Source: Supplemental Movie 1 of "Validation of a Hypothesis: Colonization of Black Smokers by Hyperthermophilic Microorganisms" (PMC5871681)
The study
The authors ask how hyperthermophilic archaea might colonise newly formed black smokers (hydrothermal vent chimneys). They mix live, motile cultures with ground mineral material and film the cells at their growth temperature by light microscopy; other samples are examined by electron microscopy.

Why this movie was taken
It is one of the recordings of single cells near solids. The cells are Pyrococcus furiosus (strain not stated for this movie), with ground Icelandic lava, a porous volcanic glass used as a stand-in for black smoker material. The sample is in a sealed glass capillary with an inner height of 100 µm, filmed at 95 °C, focused near the capillary bottom. There is no fluorescent marker; flagella are not labelled. The image looks like phase contrast, in a single panel. The paper selected particles of about 3 to 20 µm. Magnification is 400-fold with a further two-fold enlargement, showing a section of the full screen. No scale bar, clock or frame interval is given.

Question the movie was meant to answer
How do swimming cells behave in the neighbourhood of lava particles, and does any cell's behaviour change over time?

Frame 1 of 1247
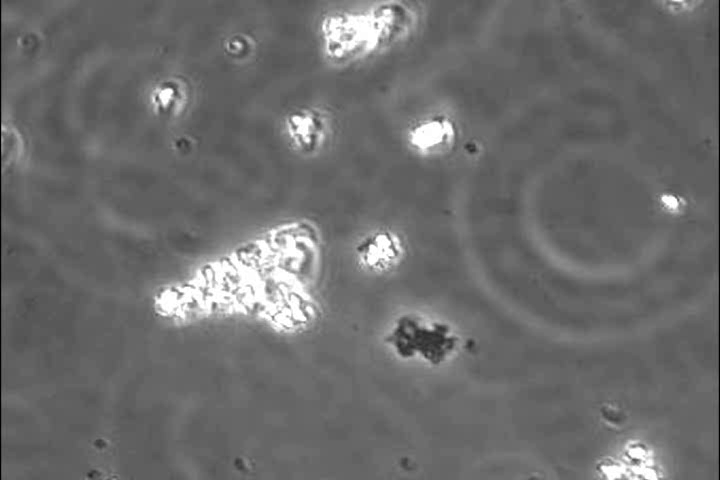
The system is a population of *Pyrococcus furiosus*, an anaerobic, heterotrophic archaeon that grows near 100 °C, so at 95 °C its cells should be metabolically active and able to swim. From other work, each roughly micrometre-sized coccus carries a tuft of archaella (called flagella here). ATP-driven motors rotate these filaments to propel the cell, and the same filaments can bind surfaces and neighbouring cells. Swimming *P. furiosus* is reported to alternate fast, fairly straight runs with slower zigzag movement close to surfaces, probably a way of searching for a place to settle. For a vent archaeon, holding on to hot rock would prevent being swept into cold seawater. The movie asks whether cells passing lava change from travelling to searching or staying.

At the start, porous lava fragments, strongly refractile in phase contrast, offer rough surfaces amid open medium. The small, dark, rounded bodies scattered between them are probably single cells or pairs, some out of focus above or below the focal plane. One lies beside a compact lava grain, and another beside a dark, irregular aggregate that could be clumped cells or opaque mineral. Proximity does not show attachment, and one frame cannot separate swimmers from stuck cells or fine debris; the archaella are too thin to see.

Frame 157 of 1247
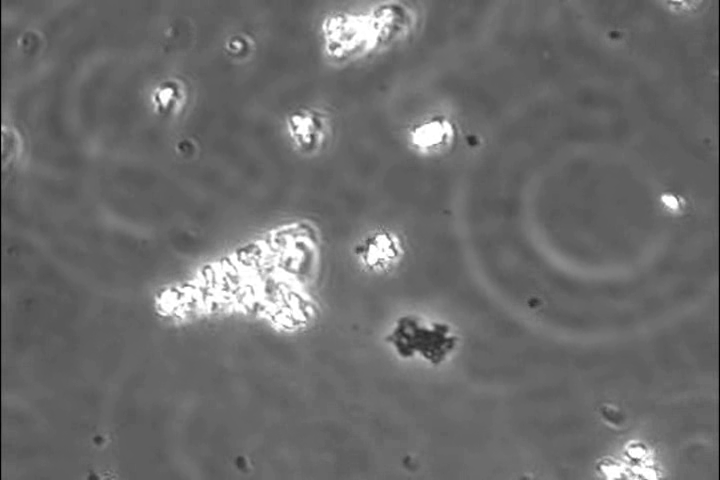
The *P. furiosus* population now splits into travelling cells and cells that stay beside a solid. The cell next to the dark aggregate swims off at once, turns back in open medium, returns after about 100 frames, skirts the aggregate's lower edge in and out of focus, then leaves again. It covers roughly one cell diameter every two to three frames, so it was visiting, perhaps inspecting the surface, rather than settling. Other cells cross near the upper lava. They curve in different directions at the same time, which fits archaella-driven swimming and argues against bulk flow.

The body beside the compact lava grain shifts by somewhat under its own diameter while jiggling, so it is probably tethered loosely to the glass or the grain. On the small rough grain, a dark cell swings repeatedly from the flank facing the large lava to an outer corner and back while the grain stays still, reaching the corner about every 15 frames. The recurrence suggests a cell held by a tether and turned by its archaella, with a still irregular path; Brownian wobble of a tethered cell is less likely but not excluded.

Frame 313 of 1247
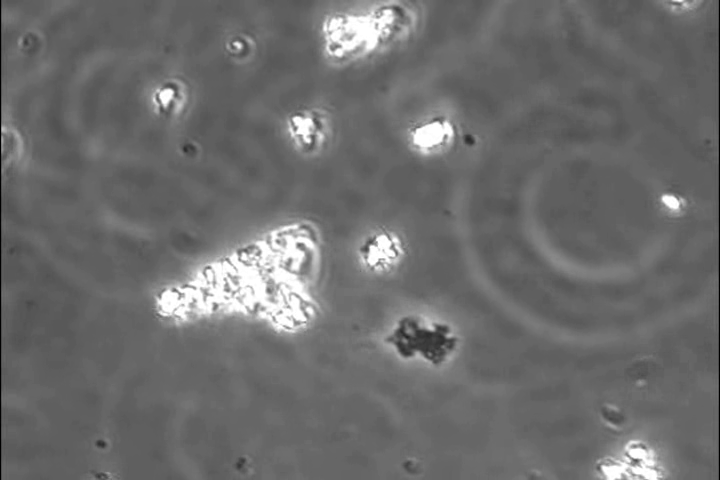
The cell at the small rough lava grain now circles rather than merely wobbling. It passes from the flank facing the large lava, outward, round to the outer corner, and back close to the grain, in the same sense each time and about once every 15 frames. Random thermal motion on a tether has no preferred sense, so rotating archaella are probably driving it, as in tethered cells of *Halobacterium*, another archaeon, which turn steadily in one direction (PMC6534597). The filaments that hold the cell may be among those that turn it. In the last few views the circling has stopped and the cell lies faintly against the flank; it has not departed.

The swimmer that left the aggregate makes a wide arc through open medium and curves back past the oval body toward the lower lava cluster. Another crosses the far side of the field, and sharp and blurred views alternate as swimmers change height. The compact grain's resident drifts about a third of a diameter toward its grain and its jiggling begins to lessen, as if its hold were firming. No swimmer visibly becomes a settler.

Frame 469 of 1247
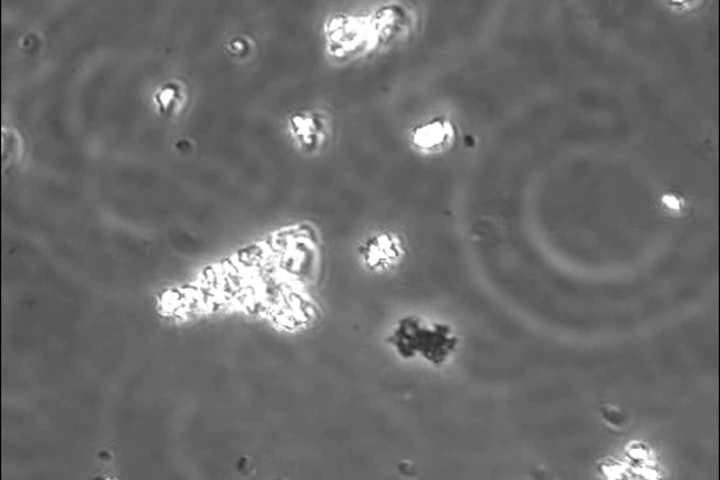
A roaming *P. furiosus* cell now visits the compact lava grain and stops beside its resident. It swims in from open medium, slows along the grain's edge, and comes to lie one cell diameter from the resident, so the two resemble a doublet. For about 30 frames it hardly moves; then it slips round the resident and swims away. By now it is out of focus between the grain and the dark aggregate. A swimmer that normally covers a diameter in two to three frames would not overlap this long by chance, so this was probably brief binding, to the resident, the grain or the glass. Archaella of this species do bind other cells (PMC4263178). The resident does not shift during the contact, and its own jiggling has fallen to about a quarter of its early level, which suggests a firmer hold.

The cell on the small rough grain also changes state. It swings out to the flank and stands off, almost still, for about 60 frames, then draws in toward the grain. A smaller, fainter dark body then remains on the flank, where the grain's edge was bright whenever the cell was at the corner. The cell has therefore probably gone from circling to being held against the lava, tipped or partly hidden, although its identity is not certain.

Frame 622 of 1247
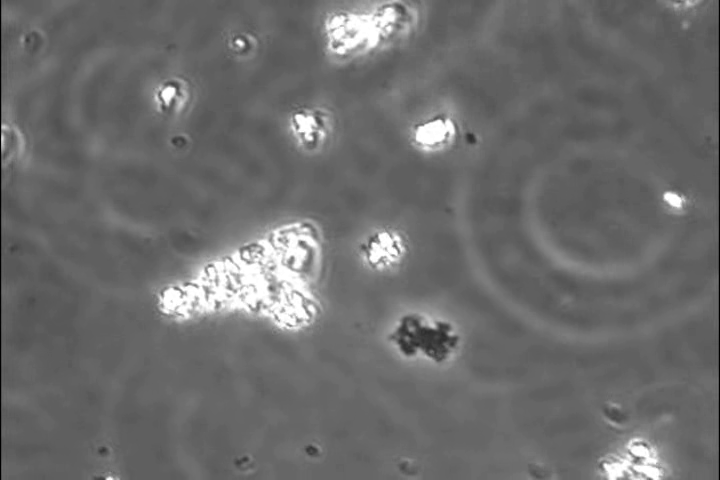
A *P. furiosus* cell now lingers in the focal plane, near the capillary floor, rather than crossing quickly. It comes into view at the field's edge beside a body that stays put, already creeping rather than swimming, inches inward, then moves away from that neighbour and toward the aggregate by roughly two cell diameters before pausing again. This is far slower than the swimmers. It fits the slow, surface-near searching described for this species, with archaella perhaps catching briefly on the glass, though thermal diffusion beside the wall or weak flow could produce similar displacements. It is on open glass, so the slow movement needs no lava contact.

The visitor that left the compact grain passes between the dark aggregate and the rough grain, loses focus as it changes height, and fades without stopping. Other blurred cells appear briefly near the upper lava, consistent with swimming at other heights. The compact grain's resident keeps a constant distance from its grain and barely jiggles, supporting tethering. The dark body on the rough grain's flank also stays in place through the whole interval, as expected if the formerly circling cell is now held there.

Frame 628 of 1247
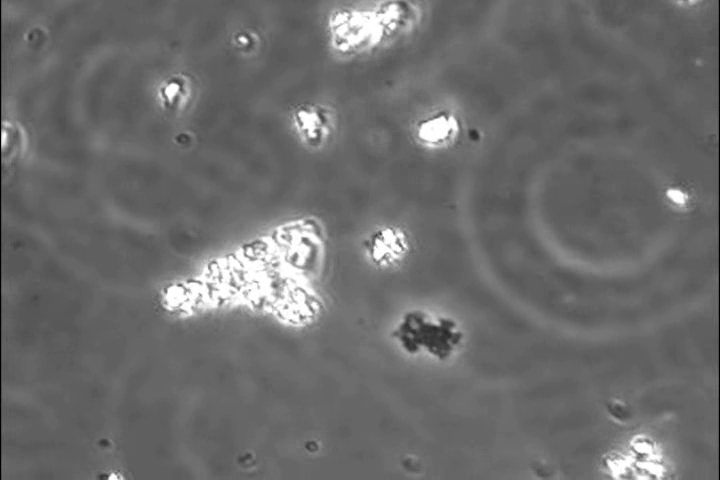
The near-floor *P. furiosus* cells barely change over these few frames. Lava, aggregate and most small bodies shift together by about half a cell diameter, so the capillary or stage moved rather than the cells.

Measured against those solids, the lingering cell moves less than half its diameter while its contrast changes from dark to ring-like. It is probably bobbing slightly in height near the glass, a motion that thermal diffusion alone could produce. The compact grain's resident keeps its place beside the grain, as expected for a tethered cell.

One tiny bright body does travel, leaving the lava at the field's upper corner in a nearly straight line by roughly four cell diameters. At this speed it is probably a swimmer outside the focal plane. A faint ring also appears between the two small grains near the upper lava, probably another defocused cell. At the small rough grain, the dark body on the flank facing the large lava is still present and slightly clearer, probably the cell that earlier circled there.

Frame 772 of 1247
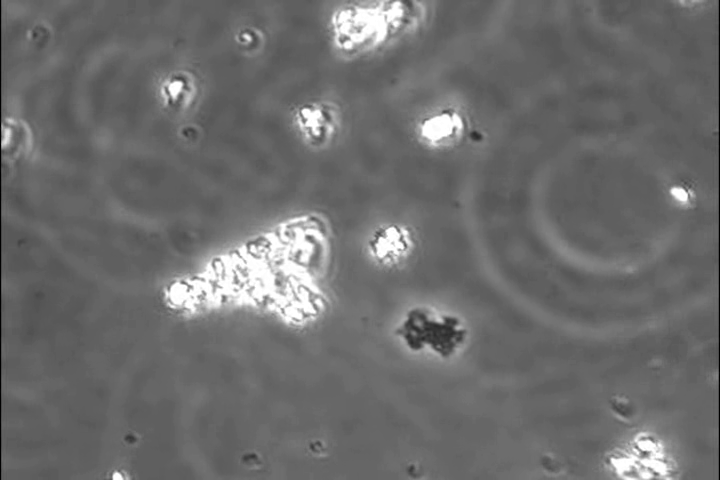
The *P. furiosus* population still splits into passing swimmers and cells that stay near the floor, but one of the latter now travels slowly. Near the edge of the field farthest from the upper lava, a small dark body that had stayed local passes a stationary bright fragment and ends somewhat over two cell diameters away. It hardly moves at first, makes most of the distance in the middle of the interval, then halts. The net direction fits slow archaella-driven searching or a weak hold on the glass, though diffusion beside the wall remains possible.

The earlier lingering cell stays local, so its two-diameter move was not the start of steady travel. The compact grain's resident also keeps its place, still consistent with tethering.

Two swimmers pass through without stopping. One follows the faint ring seen before: it rounds a small grain and the upper lava, comes into focus, turns back past the tip of the large lava and leaves the field. Out of focus it looks like a bright spot with a ring, in focus it is dark. Another descends into focus beside the oval body near the lower lava cluster, slows there, then moves off and rises out of focus. At the small rough grain the dark body now sits flush against the flank, so the cell once circling there is probably still held.

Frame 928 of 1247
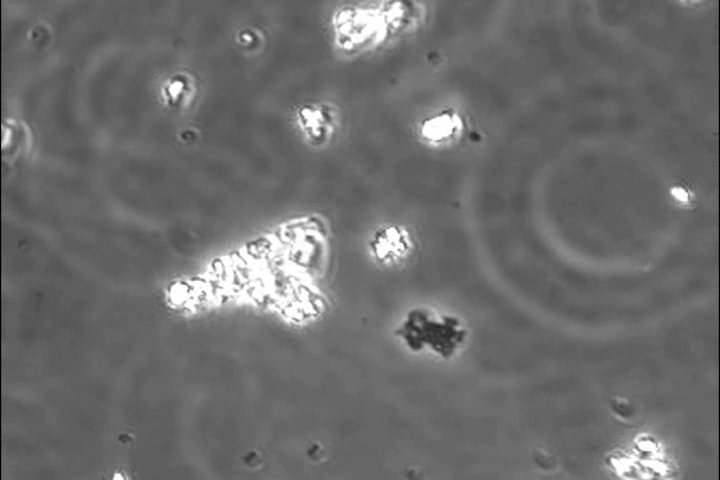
The *P. furiosus* cells near the floor mostly stay local in this interval, and the slow traveller has lost its momentum. It gives back somewhat over half a diameter of its earlier advance, mainly in one small step midway, and otherwise only wanders. Its earlier displacement therefore did not become sustained travel. Its archaella may have caught on the glass, or a searching bout has ended; near-wall diffusion now explains its motion equally well.

The earlier lingering cell also moves less than a diameter while its contrast changes, probably a small change in height or tilt. The compact grain's resident stays beside its grain through every view but creeps slightly toward it. This strengthens the case for a hold on the grain or the glass beside it.

Travelling cells have not disappeared: a swimmer enters above or below focus beside the upper lava, skirts that lava, and sharpens into the dark, rounded body that now lies in open medium between the upper lava and compact grain. It passed close to the upper lava without stopping. The small dark body on the rough grain's flank persists, so that cell probably remains held.

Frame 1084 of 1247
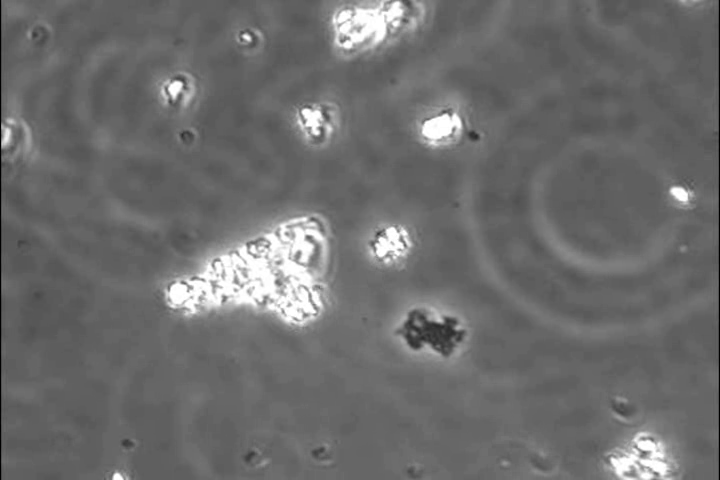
A single swimming *P. furiosus* cell now tours several solids without settling. The dark body in open medium swims out beyond the compact grain, turns back, passes over or beside the resident and the grain in about a dozen frames, continues past the small rough grain, loses focus, skirts the dark aggregate, sharpens again and leaves toward the lower edge of the field. It keeps up roughly a diameter every two to three frames and meets the resident without stopping, unlike the earlier visitor. Contact with a surface or another cell therefore does not guarantee capture. In the last view the aggregate-facing corner of the large lava looks altered, possibly a defocused cell overlying it.

The slow traveller shifts less than a diameter, forward again and then slightly toward the fragment it had passed, favouring confined wandering or a loose tether over directed searching. The lingering cell stays local. The compact grain's resident edges a little closer to its grain.

A tiny bright body in open medium creeps about four cell diameters toward the isolated bright grain. Its slow, fairly steady path could be a defocused cell that is not swimming, or a drifting particle. Attached neighbours cannot exclude weak flow away from the floor.

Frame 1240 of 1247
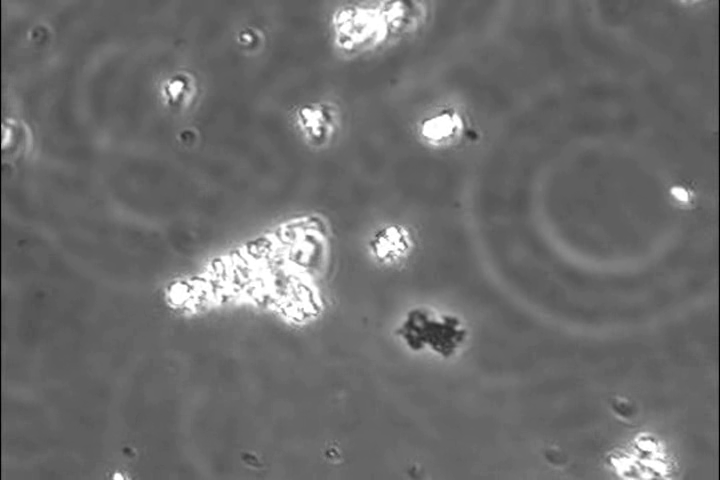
By the end of the movie, the *P. furiosus* population still contains brief visitors and long-term stayers, with no free swimmer seen to settle on lava in this interval. Swimmers loop through the space between the small grains opposite the compact grain and the lava cut off by the field's edge. One reaches that lava and is lost from view beside it, so its fate is unknown.

The slow traveller makes an excursion of about a diameter and comes back, ending slightly nearer its fragment, which further favours a loose tether or confined wandering. The lingering cell holds position for most of the interval, then shifts a little over one diameter within about 20 frames. It also turns ring-like, suggesting a change of height. A body near the lower lava shifts late by about a diameter in roughly the lingering cell's direction, as does a faint bright speck heading toward the aggregate, so weak flow may contribute.

The compact grain's resident edges about a quarter of a diameter closer to its grain in the first half of the interval, then stays there. It hardly jiggles, strong evidence of retention, though archaellar binding remains inferred. The large lava's altered corner never resolves into a distinct cell.

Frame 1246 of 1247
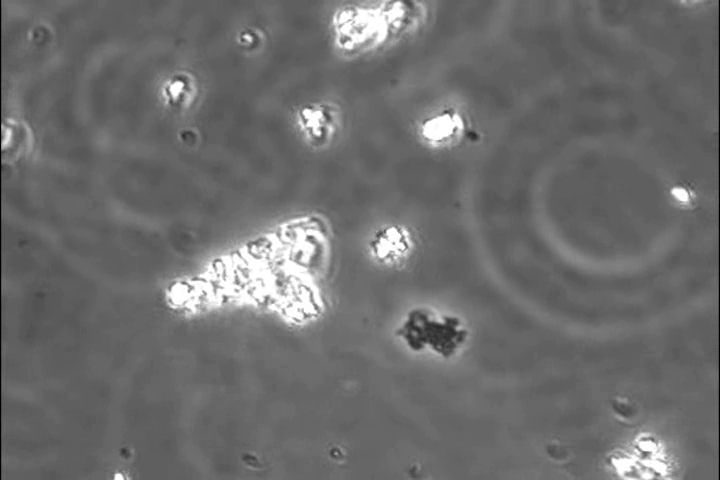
The near-floor *P. furiosus* cells make only small, local movements in these last few frames, and no swimmer becomes a settler. Measured against the lava, the slow traveller and the lingering cell each shift by roughly a third of a cell diameter, in nearly opposite directions. Thermal diffusion near the glass, perhaps with loose archaellar tethers, could explain both. Their divergence weakens the last note's suggestion of shared flow, at least as the cause of these shifts.

The faint bright speck still moves toward the aggregate by about one cell diameter, and the body near the lower lava shifts in a similar direction but less far. Weak flow above the floor, diffusion or slow swimming all remain possible.

The cells beside lava do not change. The compact grain's resident keeps its place, consistent with retention, although the movie never shows it arriving or what holds it. The small dark body also remains on the rough grain's flank, so the cell that circled there early on has probably stayed.

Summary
*Pyrococcus furiosus* swims by rotating archaella; from other work, these also bind surfaces and other cells (PMC4263178). Here archaella are invisible, so their role is inferred. Only frame numbers are available for timing.

The population contains swimmers, covering about one cell diameter every two to three frames, and long-term stayers. One swimmer leaves the dark aggregate (1), returns (about 100–136) and leaves again. A cell at the small rough lava grain circles on one side of it about once every 15 frames (1–301), stops, stands off almost still (about 322–376), then draws in; a smaller dark body remains on that flank to the end. A visitor lies against the compact grain's resident for about 30 frames (400–430) and swims off. Another swimmer passes the upper lava, compact grain, resident, rough grain and aggregate without stopping (about 907–1085). One near-floor cell creeps into view from about 472 and stays on open glass to 1246. Another moves somewhat over two diameters (mostly 660–740), then wanders.

The resident stays beside the compact grain from 1 to 1246, approaching it by about one diameter overall while its jiggling falls to about a quarter of its early level. Tethering is probable; weak flow and thermal motion limit claims about the cells on glass.

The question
The movie answers it largely for cells that are already close. Near lava, swimmers mostly pass or skirt particles without slowing for long; one stops briefly beside a resident (400–430). Behaviour does change over time in the rough-grain cell, which circles, halts, and then probably becomes held against the grain (301–388), and in the resident, whose motion shrinks and whose gap closes. Both look like a loose hold becoming firmer. The cell on glass was already slow when it entered, so it does not show a swimmer slowing. No free swimmer is followed all the way to lasting attachment on lava. Without a frame interval or scale, speed cannot be given in physical units, and nothing shows that lava holds cells better than glass does.

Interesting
1. The rough-grain cell circles in one consistent sense, clearest from about 157 to 301, then stops before being drawn in. Working archaella may turn a tethered cell until more of them bind. The one-way circling is fairly certain; that archaella drive it, and that the body left on the flank is the same cell, are probable. Test: film at higher speed with a calibrated frame rate, comparing live, killed and archaella-deficient cells.

2. The resident closes on its grain in steps, mainly about 200–330 and 840–1170, and its jiggling drops around 250–330. A tether could be shortening or gaining contacts, or the cell may have moved within its slack. The approach and quietening are fairly certain, the cause is not. Test: track gap and jiggle continuously in the same live, killed and mutant cells.

3. The first visitor stops against the resident for about 30 frames, whereas a later swimmer passes the same cell without stopping (967–979). An attached cell might sometimes catch passing cells and seed a cluster. Confidence is moderate for brief binding, low for its role. Test: film in several focal planes, and compare stopping at occupied and empty grains.

